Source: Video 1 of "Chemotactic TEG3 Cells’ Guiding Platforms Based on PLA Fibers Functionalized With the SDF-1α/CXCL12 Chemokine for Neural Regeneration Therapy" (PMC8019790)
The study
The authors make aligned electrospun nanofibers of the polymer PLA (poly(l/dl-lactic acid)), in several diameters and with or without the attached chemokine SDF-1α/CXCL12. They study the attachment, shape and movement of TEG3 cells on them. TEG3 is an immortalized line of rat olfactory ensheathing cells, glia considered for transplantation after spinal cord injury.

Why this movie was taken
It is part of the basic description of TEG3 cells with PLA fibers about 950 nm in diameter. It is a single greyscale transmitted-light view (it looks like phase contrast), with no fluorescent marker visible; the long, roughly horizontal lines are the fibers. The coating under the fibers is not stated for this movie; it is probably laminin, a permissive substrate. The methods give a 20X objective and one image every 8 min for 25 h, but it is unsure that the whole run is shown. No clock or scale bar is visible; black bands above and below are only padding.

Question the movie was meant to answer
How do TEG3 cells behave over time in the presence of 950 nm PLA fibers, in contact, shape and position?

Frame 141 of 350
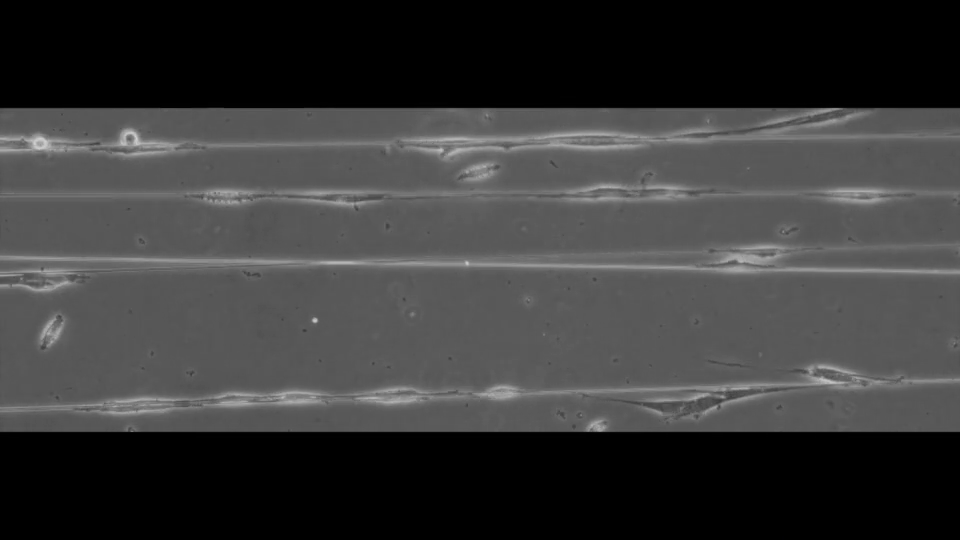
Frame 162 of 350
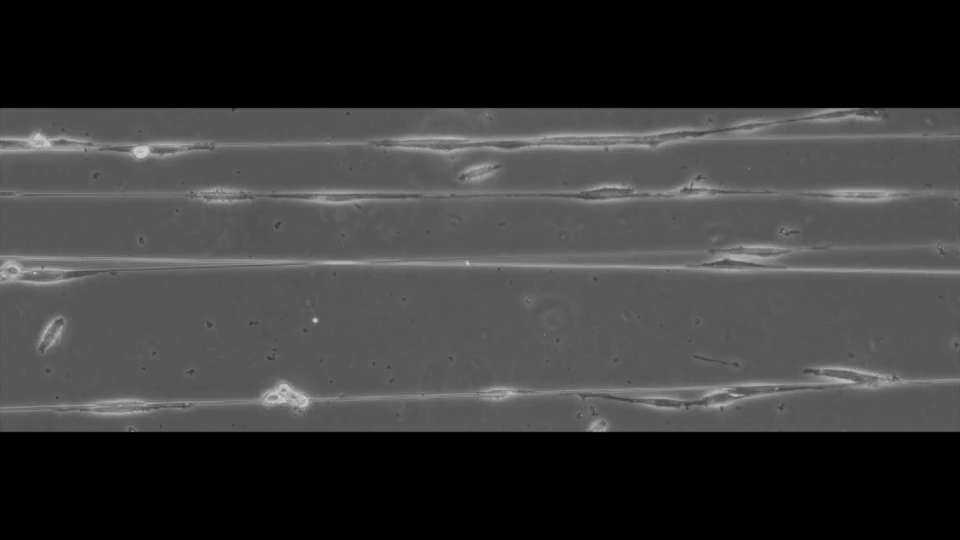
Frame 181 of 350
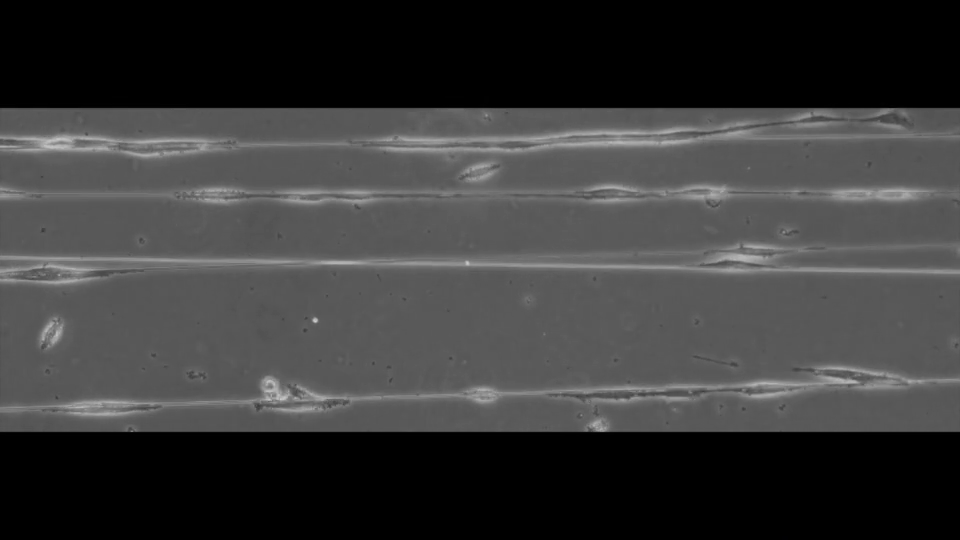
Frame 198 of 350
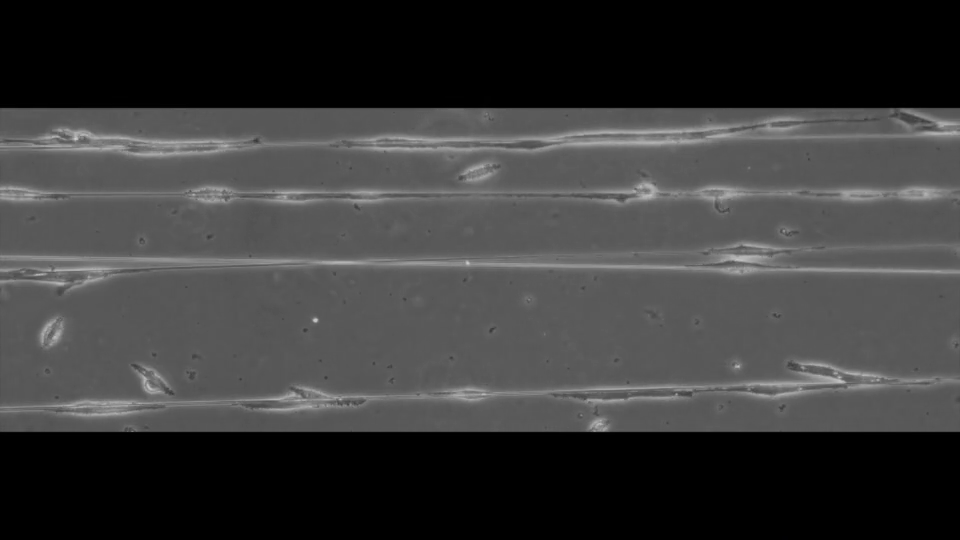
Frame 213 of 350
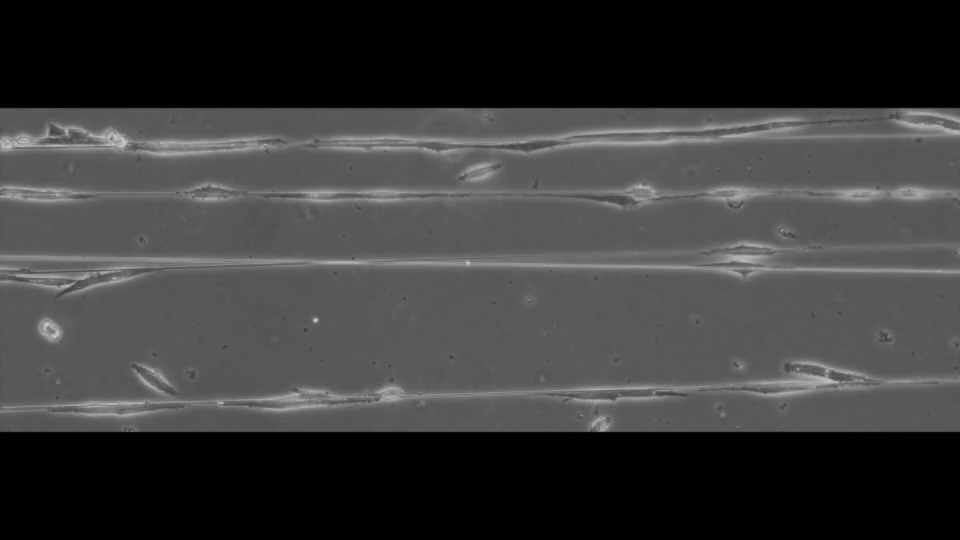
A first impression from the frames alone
A torn-off process appears to stay stretched for many images, then collapse into one bright dot. Seen: after the process parts (138-141), a thin straight remnant stays on the flat surface at 150, 160, 170, 180 and 190. By 198 the remnant is gone and a compact bright dot sits near its cell-side end. The dot holds its place at 200, 210, 213, 220, 229, 240, 250 and 260, and is no longer evident at 270. Inference: the severed process may have become a nucleus-free cytoplast that kept its adhesions and tension, then contracted by itself. Established: enucleated fragments of other cells can stay adherent and contractile. The notes treated the remnant as inert, so the delayed collapse is unexplained. It would suggest that the recoil seen in whole cells does not need the cell body.

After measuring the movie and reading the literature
Torn-off cell arm waits, then suddenly balls up
In one case, a glial cell tore off its own thin arm, and the stranded piece stayed stretched on the dish for 21 images and then, between one image and the next, was replaced by a compact body at its torn end that turned bright and stayed there until a rounded cell covered it.

This is one event in one cell, and what drove it is untested: the movie has no membrane, actin or nuclear label, and the collapse fits between two images.

A TEG3 cell on the lowest fiber held a thin process out over the flat surface. Between two originals (138 and 141) the process parted; the cell side sprang back and the outer piece stayed. The file repeats pictures, 147 distinct in 350 frames, so timings here count originals.

The piece stayed for 21 images as a straight line, about 48 px long where clearest. Its torn end thickened into a knob that retreated a few pixels; the outer tip was still near x 694 at 189. At 191 the line was gone, apart from a faint stub, and a haloed body sat on the knob. Over the next images it brightened, peak 27 at 189 to 100 at 198, and its visible area rose from 53 to about 135 px. It stayed for 28 intervals, until a rounded cell covered the site at 261; it was gone when that cell left.

The first reader's observation is therefore confirmed, except that no continuous shortening was recorded. Drift is about a pixel. No narrow thread joins piece and cell in the averaged gap, where the intact process shows clearly, and no residue is left along the old line. Debris does settle in this dish, at 30 other sites, but no other bright dot appeared on bare surface away from the lower edge, and the knob was there beforehand.

The interpretation is only partly supported. Withdrawal of the whole piece after its outer hold failed fits best. Active contraction is the likeliest single cause at 0.40, but passive recoil (0.25), a dying fragment (0.15) and a shaft that broke up beside a rounding knob (0.15) remain. Automatic length was too gappy to help, and slight tip movements after the tear are undecided. No repeat was found: none elsewhere in Video 1, and Videos 2 and 3 were sampled without a usable case.

The source paper does not report it in the text read, in any of its four figures or in its supplement. The kind of behaviour is known: whole cells round up by actomyosin after losing adhesion, enucleated cells keep their mechanics, cut fragments bleb. What is left is a single natural tear with a long wait in this glial line. Laser cutting with LifeAct and a nuclear dye, imaged every few seconds with and without blebbistatin, would separate contraction from recoil.

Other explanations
Passive recoil after the outer adhesion failed: 0.25. Fits the snap; explains the slow brightening less well.
Dying fragment rounding late: 0.15. Fits the 21-interval wait; the dot then stays compact and attached for 28 intervals, which does not exclude it.
Shaft broke up or washed off while the existing knob rounded up: 0.15. Not excluded, because phase contrast does not give mass; the stub at 191 and the larger body are only weakly against it.
Pulled through a thread from the parent cell: 0.02. The direction fits, but no narrow line is seen in the gap and the dot stops at the old torn end. A thread below resolution is not excluded.
Unrelated particle landing: 0.02. Debris does settle often (30 sites), but the knob was already there for about 20 images and no other bright dot arrived on bare surface away from the lower edge.
Repeated frames, drift, focus: 0.01.

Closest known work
Nearest opened: PMC10165398 (passages read): HeLa cells losing adhesion round up over about 15 min through actomyosin-driven remodelling. Same spread-to-round change; differs in being whole nucleated cells with an enzyme.
PMC7500557 (passages read): enucleated REF52 fibroblasts and HT1080 cells keep actin structure and stiffness. Same point that no nucleus is needed; differs in whole cytoplasts made by centrifugation and no collapse.
PMC4552846 (passages read): needle-cut anucleate Dictyostelium fragments bleb. Same in being active fragments; different cell, cut and behaviour.
PMC12341899 (listing only): enucleated cells studied for migration.
From memory, not tested: motile microplasts of fibroblasts and glioma cells; a search did not return such a paper.
Left as new: one natural tear in this olfactory ensheathing cell line followed by a 21-image wait and a one-interval collapse. Ten keyword searches of the open collection cannot show that it was never described.

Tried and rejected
Threshold length tracking: too gappy for a shortening curve.
Regrowth of the outer tip: it reads x 705-708 at 141-143 and 692 at 150, and again 699 at 169 and 690-691 at 172. It had reached about x 690-696 before the tear, so this may be faint contrast or slight re-extension; left undecided.
First landing scan missed the dot itself and was discarded; the second recovers it.
Volume before and after: not possible from phase contrast; visible area was measured instead and is inflated by the halo.
Thread test: negative, with the intact process and the shaft as positive controls.
Rod scan of Videos 2 and 3: not informative.
Fate of the dot (covered, picked up or dislodged) cannot be settled.

